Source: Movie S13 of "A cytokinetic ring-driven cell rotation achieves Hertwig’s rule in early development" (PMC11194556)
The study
The authors ask how the axis of cell division is set relative to the shape of the cell in early embryos that divide inside a confining shell. They use C. elegans embryos and mouse zygotes.

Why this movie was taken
It is one of a set of mouse zygotes (CD-1 background) filmed inside glass capillaries that deform them to different degrees; this one is strongly compressed. No fluorescent marker is used. Imaging is differential interference contrast (DIC), focused on the central plane, at 37 °C and 5% CO2. Left: DIC image. Right: the same image, paler, with blue arrows showing the cytoplasmic flow field measured by particle image velocimetry. Blue filled circles are spindle pole positions: marked by hand in the first time point at anaphase onset, then inferred from the local flow, so they are approximate. The printed clock (hh:mm) runs from 00:00 to 01:19 over 80 frames, about 1 min apart. Scale bar 20 µm.

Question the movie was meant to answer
In a strongly compressed zygote, how is the division axis oriented relative to the cell's long axis, and does that orientation change over time?

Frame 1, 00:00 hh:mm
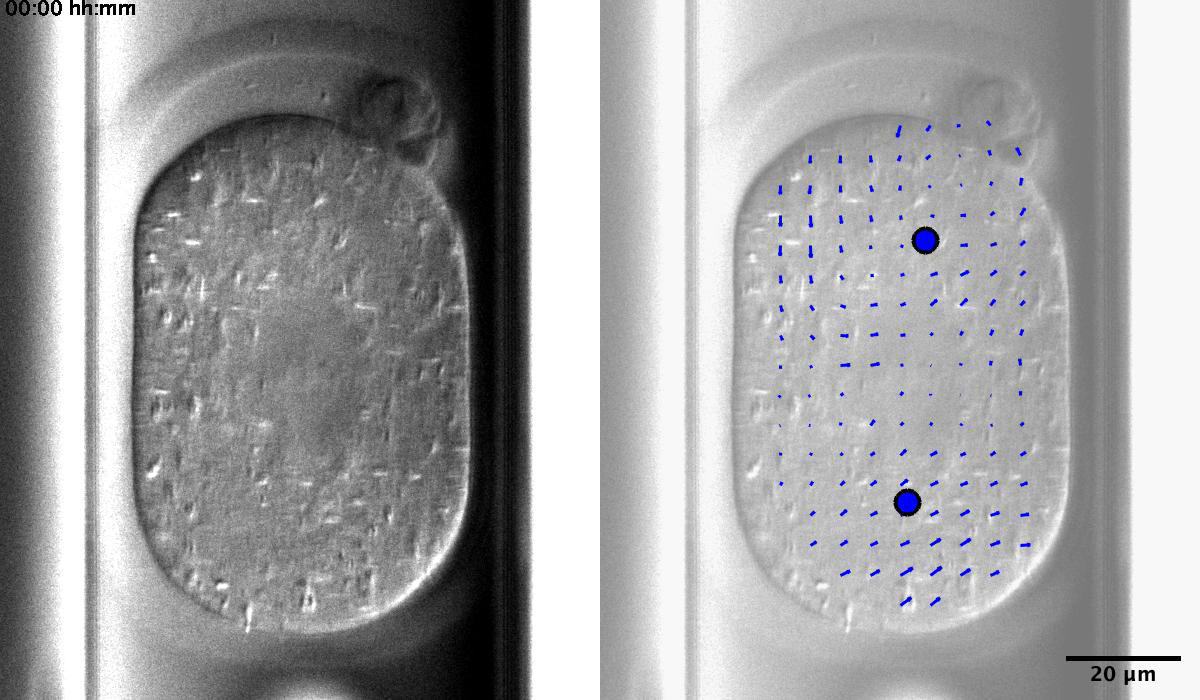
This is a one-cell mouse embryo about to split into two. Its zona pellucida, a glycoprotein shell, is squeezed by the capillary walls, so the cell is forced into a rounded cylinder roughly 90 by 60 µm. A polar body, left over from meiosis, sits beneath the shell at one shoulder of the cell.

In other work, the mouse zygote has been shown to lack centrioles: it builds its mitotic spindle around the two parental genomes from acentriolar microtubule-organizing centres, with only sparse astral microtubules to sense a distant cortex. At anaphase the spindle separates the chromosomes, then an actomyosin ring cleaves the cell across the spindle axis. The experiment asks whether strong compression makes that axis follow the long axis, and whether it stays there.

The cell is at anaphase onset. Its centre holds a smooth zone, elongated lengthwise, from which the granular organelles are largely excluded, most likely the spindle region; chromosomes cannot be resolved. The hand-marked poles lie within about 5° of the long axis, so division starts already aligned. The cytoplasm moves only weakly, with no coherent circulation about the spindle, and the cortex shows no furrow yet.

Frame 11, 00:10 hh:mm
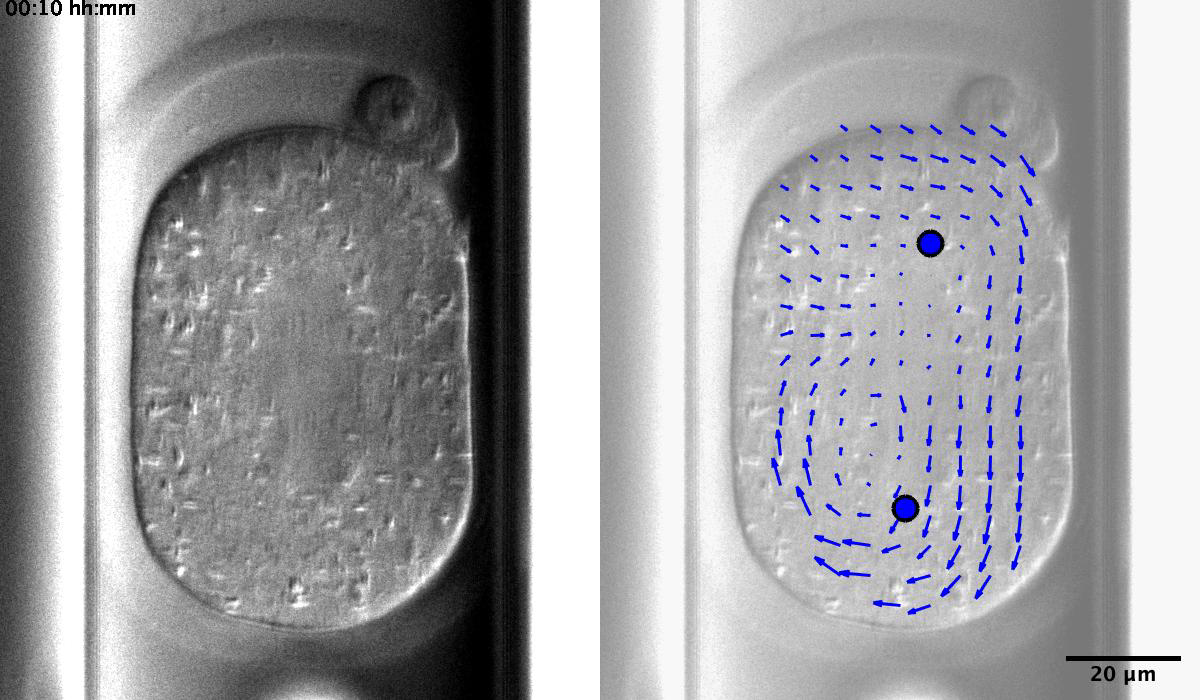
The zygote is separating its chromosomes, while from about six minutes after anaphase onset its cytoplasm begins to circulate. Faint lengthwise striations cross the middle of the smooth zone by 00:06–00:07, then resolve into two bands of short streaks about 19 µm apart by 00:10, one beyond the other along the cell's length. They are probably the two chromosome sets with their attached spindle fibres, which supports the zone's identification as the spindle and gives an axis independent of the marked poles.

Movement remains weak until about 00:06. By 00:07 cytoplasm streams past the polar-body end and down the adjoining flank, and by 00:10 it turns across the opposite end and partway up the other side. These opposing directions rule out simple drift of the embryo.

Flow is fastest at the periphery and weak in the centre, so an actomyosin cortex beginning to contract is probably dragging the cytoplasm, though slow turning of the whole cell would look similar. In compressed C. elegans embryos the actomyosin cortex does rotate during cytokinesis (PMC6803361). No furrow is visible. The cortex at the polar-body end flattens and the neighbouring shoulder fills out. The inferred poles have tilted only 1–2°, so the axis remains aligned.

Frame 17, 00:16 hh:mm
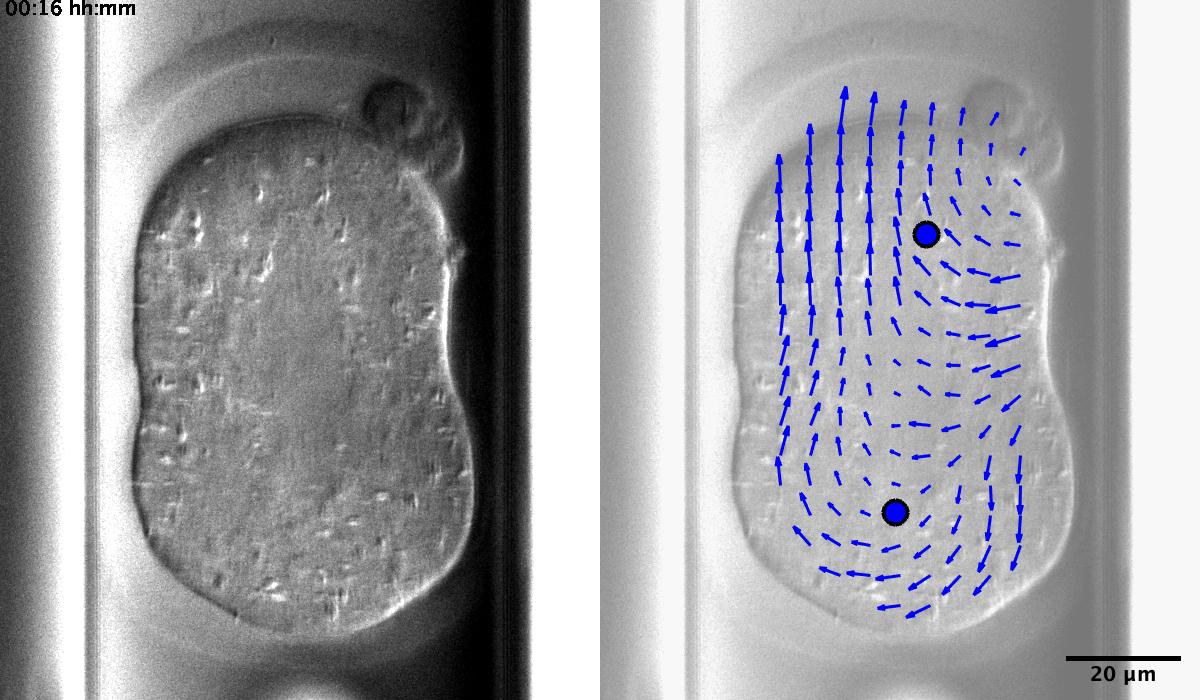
The zygote has begun cytokinesis while its chromosomes are still separating, with the flank below the polar body leading the furrow. There the cytoplasm turns inward by 00:12, and the cortex bends into a broad concavity from about 00:13. The opposite flank shows only a small notch by 00:15. An actomyosin ring is probably contracting unevenly, since it draws in one side ahead of the other.

The single loop of circulation has broken up. Cytoplasm pushed in from the leading flank now splits toward the two ends, and flow at the polar-body end has reversed to run poleward, as that end bulges out slightly. Whole-cell turning therefore becomes a poor explanation, and displacement by the furrow a better one. Some circulation persists around the opposite end.

The two striated bands move from about 19 to 23 µm apart and fade as they go, as expected of separating chromosome sets. The inferred poles part by only about 2 µm, and their axis tilts about 1° further. The bands still lie one beyond the other lengthwise and the furrow cuts roughly across the long axis, so division follows cell length.

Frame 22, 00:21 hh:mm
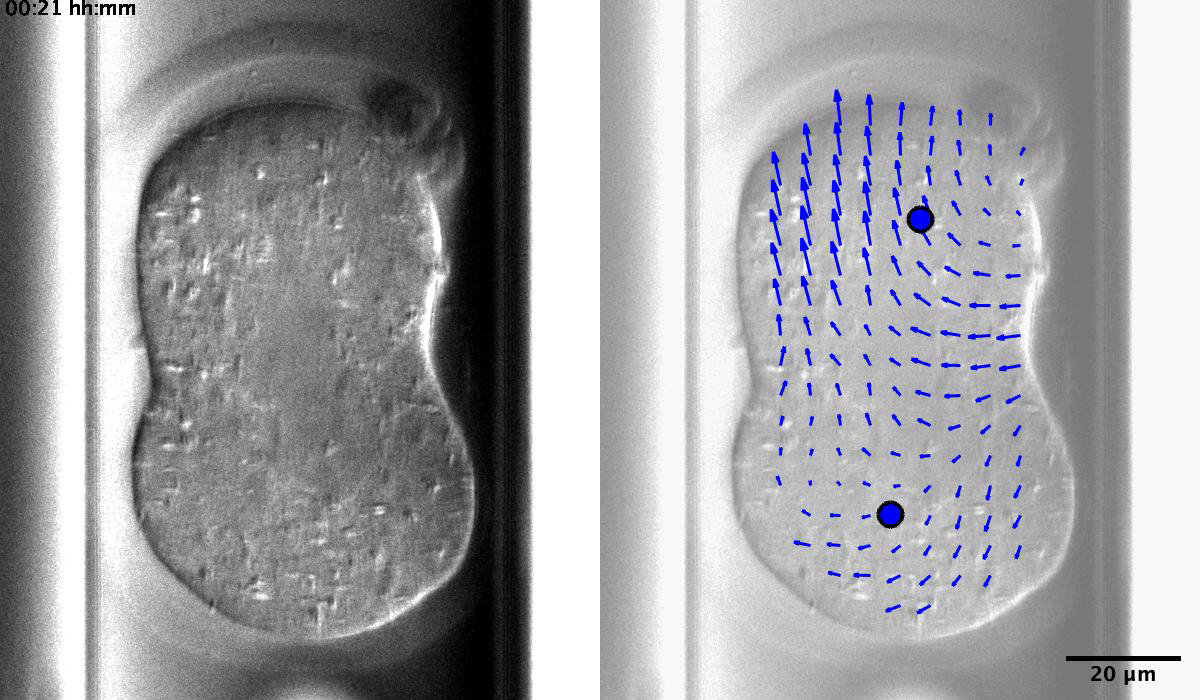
The zygote is now furrowing from both sides, still unevenly. The flank below the polar body draws in by about 3–4 µm and sharpens from a shallow concavity into a cleft, while the opposite notch deepens by only about 2 µm, leaving a waist of nearly 50 µm. The ring is probably contracting more strongly on the leading side. The two indentations are not quite opposite: the deeper one lies nearer the polar body, so the furrow is slightly oblique.

Cytoplasm displaced by the furrow goes mainly into the polar-body half, which lengthens and bulges about 2 µm toward the free space at that end. Circulation around the opposite end fades, as expected if displacement by the furrow is replacing it.

The inferred poles separate by another 3 µm, nearly all from the polar-body-side pole. Because they are tracked by flow, this may reflect cell lengthening as much as the anaphase elongation suggested earlier. Their axis stays within about 6° of the long axis.

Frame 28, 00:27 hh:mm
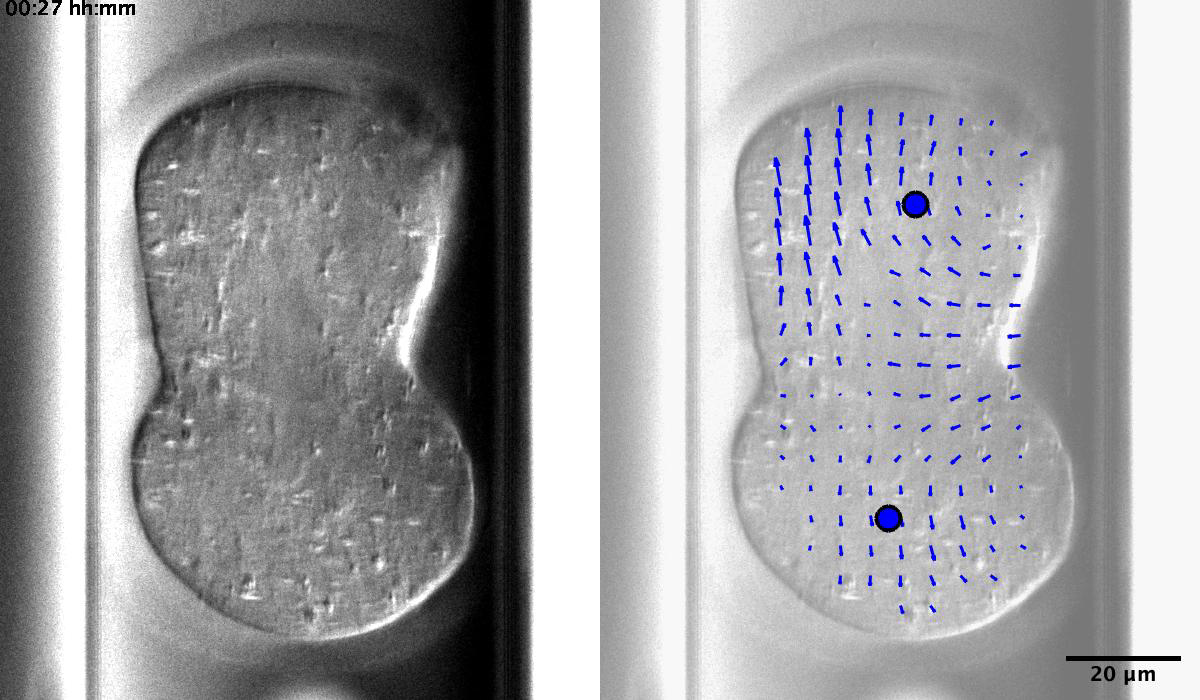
The zygote's ring keeps constricting, narrowing the waist from about 47 to 41 µm. The flank below the polar body still leads, advancing about 3–4 µm against 2 µm opposite. Its cleft sharpens and its tip shifts about 4 µm away from the polar body, so the two indentations now face each other more squarely. The earlier obliquity is therefore being corrected, probably as uneven tension evens out around the ring.

Cytoplasm from the leading flank still flows mainly into the polar-body half, which bulges another 3 µm and shifts the polar body, blurring it. By 00:26 the opposite half has exchanged its remaining circulation for weak poleward flow, so displacement now runs both ways from the furrow.

A smooth zone still spans the waist, probably the spindle midzone, though no midbody is visible. The inferred poles separate by about 3 µm more, again mostly from the polar-body side, and tilt remains near 5°: division is still lengthwise.

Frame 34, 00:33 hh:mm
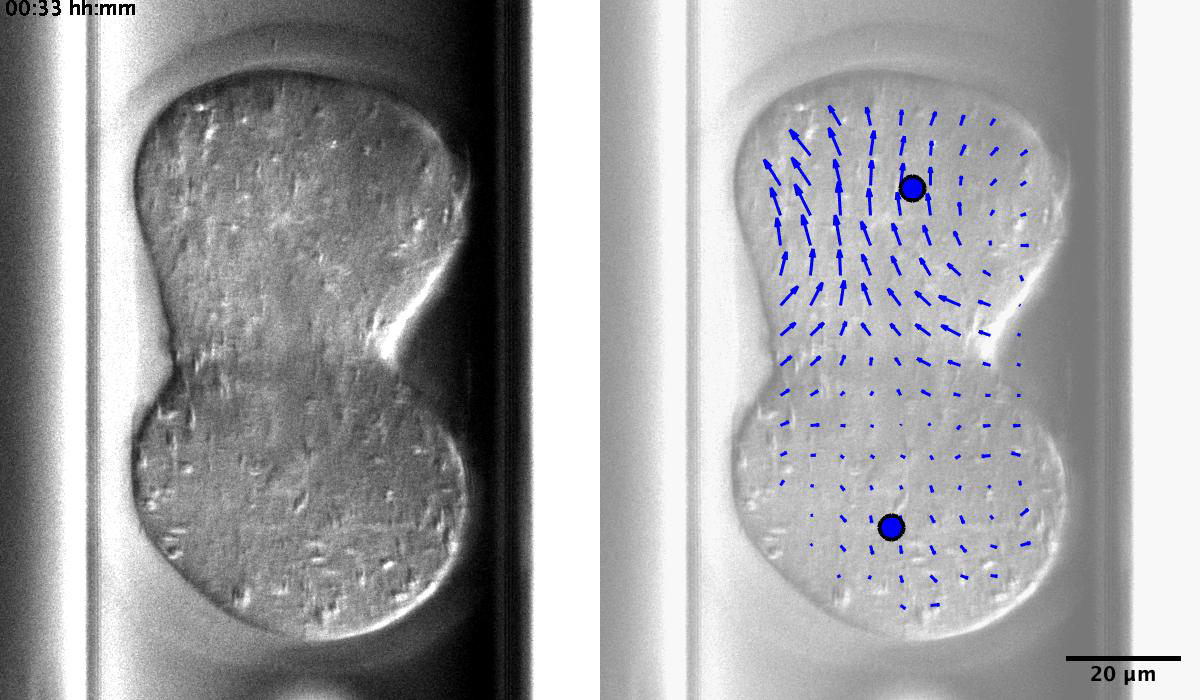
The zygote's ring keeps closing, narrowing the waist from about 42 to 36 µm, roughly the same pace as before. The flank below the polar body again advances about 4 µm against 2 µm opposite. The indentations now lie almost level, extending the correction of the early obliquity.

Displaced cytoplasm now enters the polar-body half from both sides of the waist, and that end bulges about 2.5 µm further. The shoulder beneath the polar body fills and rounds, and the polar body leaves the focal plane. The opposite half receives only a brief poleward pulse around 00:31–00:32 and its end barely advances, so the polar-body half probably has more room to expand.

In the opposite half, granular organelles now sit mostly near the cortex around a smoother centre, possibly space kept by the separating spindle half; chromosomes or nuclei remain unresolved. The inferred poles separate by another 4 µm and tilt stays within about 5°, so division remains lengthwise.

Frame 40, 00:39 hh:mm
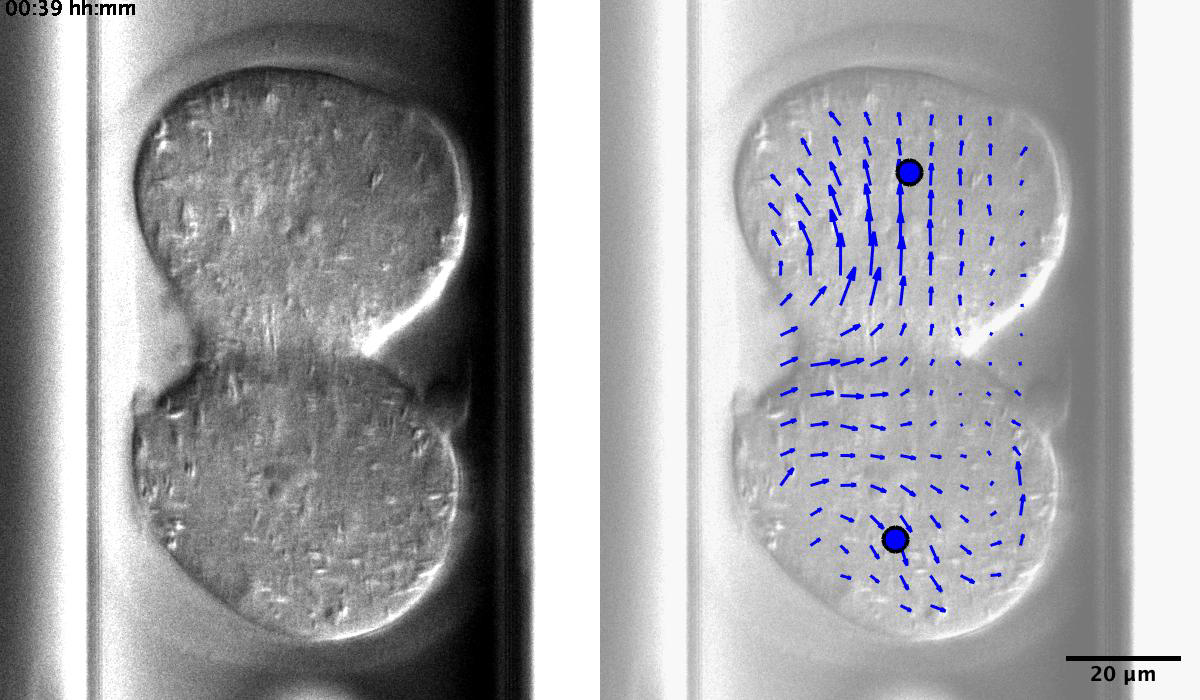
The zygote's ring keeps closing while the first nucleus-like bodies appear in both halves. By 00:38–00:39 each half holds a small group of faint, smooth rounded bodies near its centre, about 44 µm apart along the cell, where separated chromosomes should now be re-forming nuclei; DIC alone cannot confirm this.

The waist narrows from about 36 to 29 µm, perhaps slightly faster. The lead has changed sides: the initially lagging flank draws in by about 5 µm, against 3–4 µm below the polar body. Cytoplasm now crosses the waist from that flank. Around 00:34–00:36 it also streams poleward in the opposite half; from 00:37 the stronger flow returns to the polar-body half.

Both halves round up beside the cleft, probably as cortical tension shapes the future daughters. From about 00:34 a rounded body swells in the cleft below the polar body, against the opposite half's shoulder. The polar body went out of focus some 50 µm away, so a bleb is the likelier reading.

Fine lengthwise striations in the neck probably mark midzone microtubules, though stretched cytoplasm could look similar. The inferred poles separate by another 5 µm and tilt falls to about 2°. Division remains lengthwise; the halves are openly connected.

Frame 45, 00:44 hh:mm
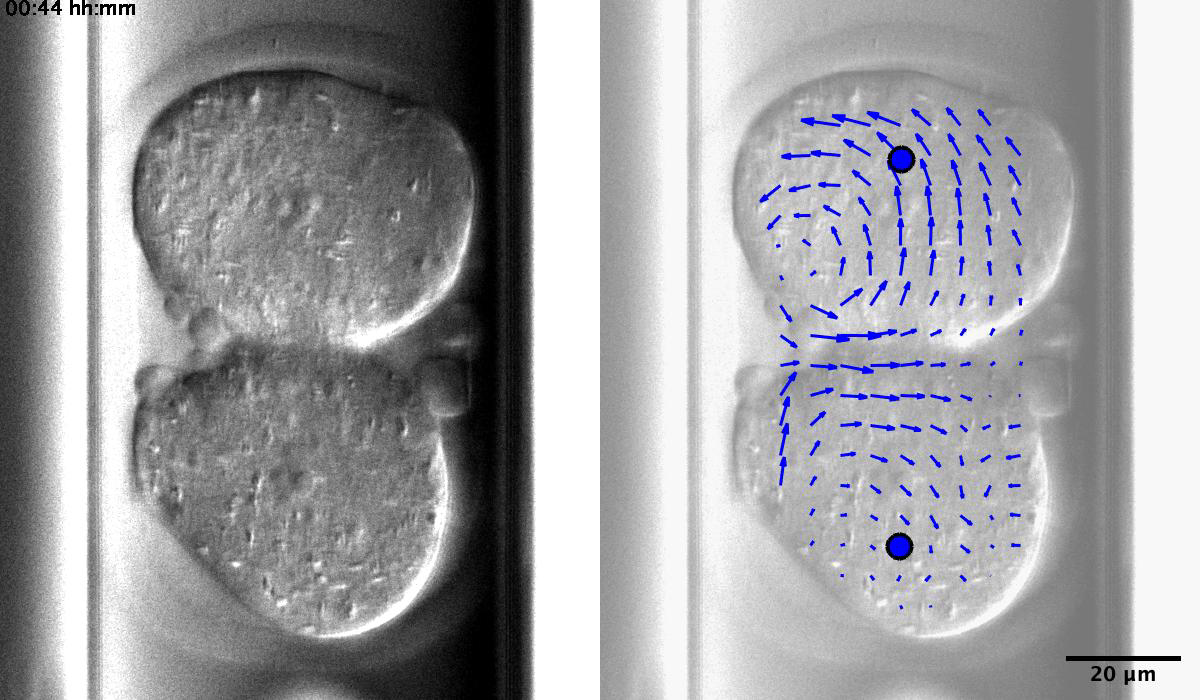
The zygote's ring closes faster, narrowing the waist from about 29 to 20 µm. The initially lagging flank now leads clearly, advancing about 6 µm against 2 µm below the polar body, so the asymmetry has reversed. Cytoplasm crosses the waist from that flank, then loops up and around the polar-body half, and its shoulder fills out. The other half narrows by about 2 µm, so it may be losing some cytoplasm through the neck.

Small rounded blebs grow beside the leading cleft from about 00:40, probably where cytoplasmic pressure lifts weakly attached membrane. In the opposite cleft the rounded body enlarges further, and from 00:42–00:43 a fainter second one appears beside it. Both are more likely blebs than the polar body, though their origin is not resolved.

The smooth rounded bodies near each half's centre become clearer, two or three on the side away from the polar body, as expected if nuclei are re-forming. They lie about 47 µm apart along the long axis. The inferred poles, 67 µm apart with almost no tilt, may have been carried too far by flow, but both support continued lengthwise division.

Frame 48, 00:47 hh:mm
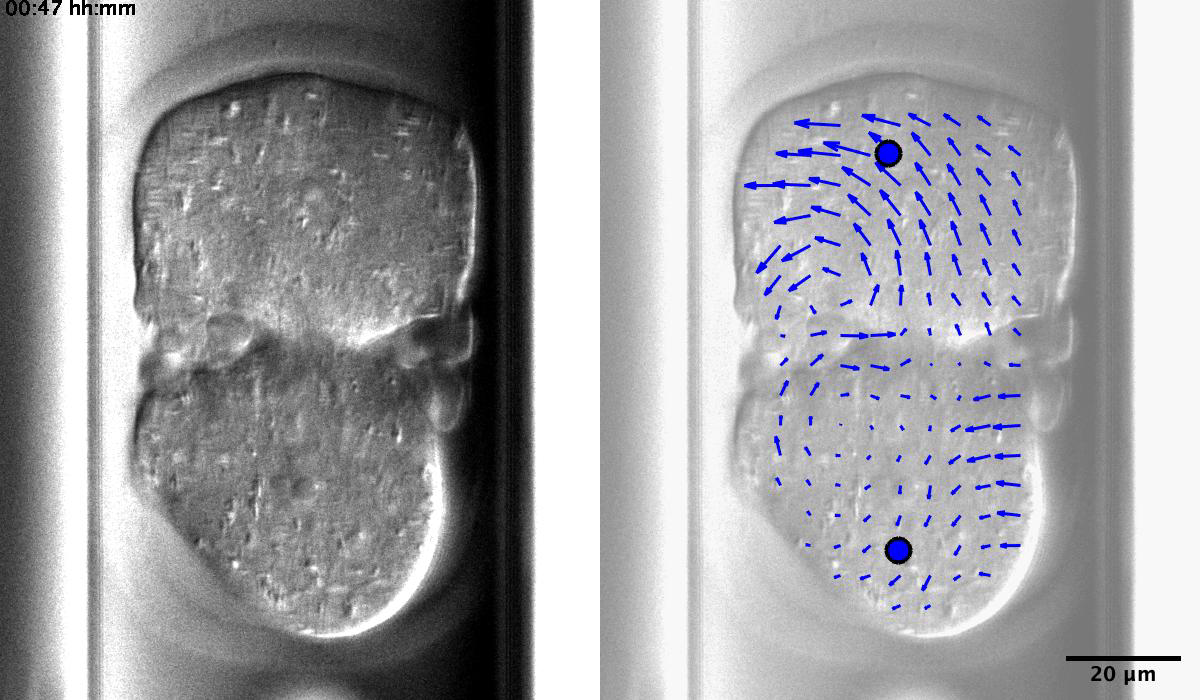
The half on the polar-body side changes from a dome into a barrel, probably because its cortex softens or its cytoplasm redistributes. Through 00:45–00:46 its cytoplasm streams sideways into the shoulder beside the leading cleft. By 00:47 both flanks have straightened against the confining shell, ending in a blunt ledge at the opposite cleft. The other half hardly changes outline, so a large transfer of cytoplasm through the neck is unlikely to be the only cause.

The ring keeps closing, narrowing the waist from about 20 to 15–16 µm, almost all from the leading flank. Rounded protrusions enlarge in its cleft, and in the opposite one the second body grows and gains a sharp outline beside the first. Blebbing on both sides fits a locally weakened or strongly pressurised cortex.

The possible nuclei remain near the middle of each half, while the inferred pole on the polar-body side is carried sideways by about 2 µm. Axis tilt stays within 2°: division remains lengthwise.

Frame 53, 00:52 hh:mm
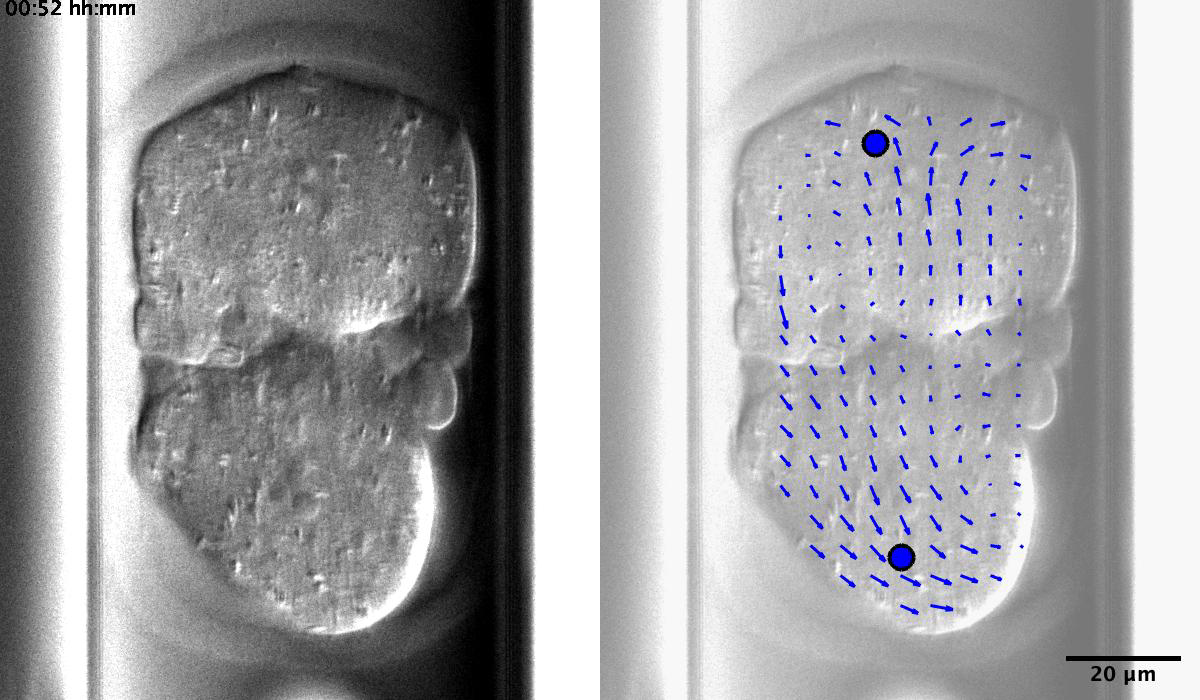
The ring keeps closing as the two halves are pressed together across the leading cleft. The tip of that cleft advances another 4–5 µm and the neck narrows from about 15 µm to less than 10 µm, only a little slower than before; a narrow opening remains. The polar-body half also spreads down into the cleft, helped by cytoplasm flowing down that flank, until only a thin boundary separates it from its neighbour. The closed gap behind the tip is therefore surface contact, while the ring itself still has some way to go. The large rounded protrusion there becomes indistinct from 00:49, so it has probably retracted, merged back or been flattened.

The polar-body half stays barrel-sided, but its end becomes gabled, with a peak about 1 µm further out and a sloping shoulder, probably from uneven cortical tension or local tethering. Cytoplasm circulates up its middle and down one flank. By 00:51 cytoplasm in the other half also streams away from the neck.

In the opposite cleft, the lower body sharpens. The central smooth structures barely move, but flow carries the inferred poles to 72 µm apart and about 4° of tilt, which may not reflect true spindle rotation.

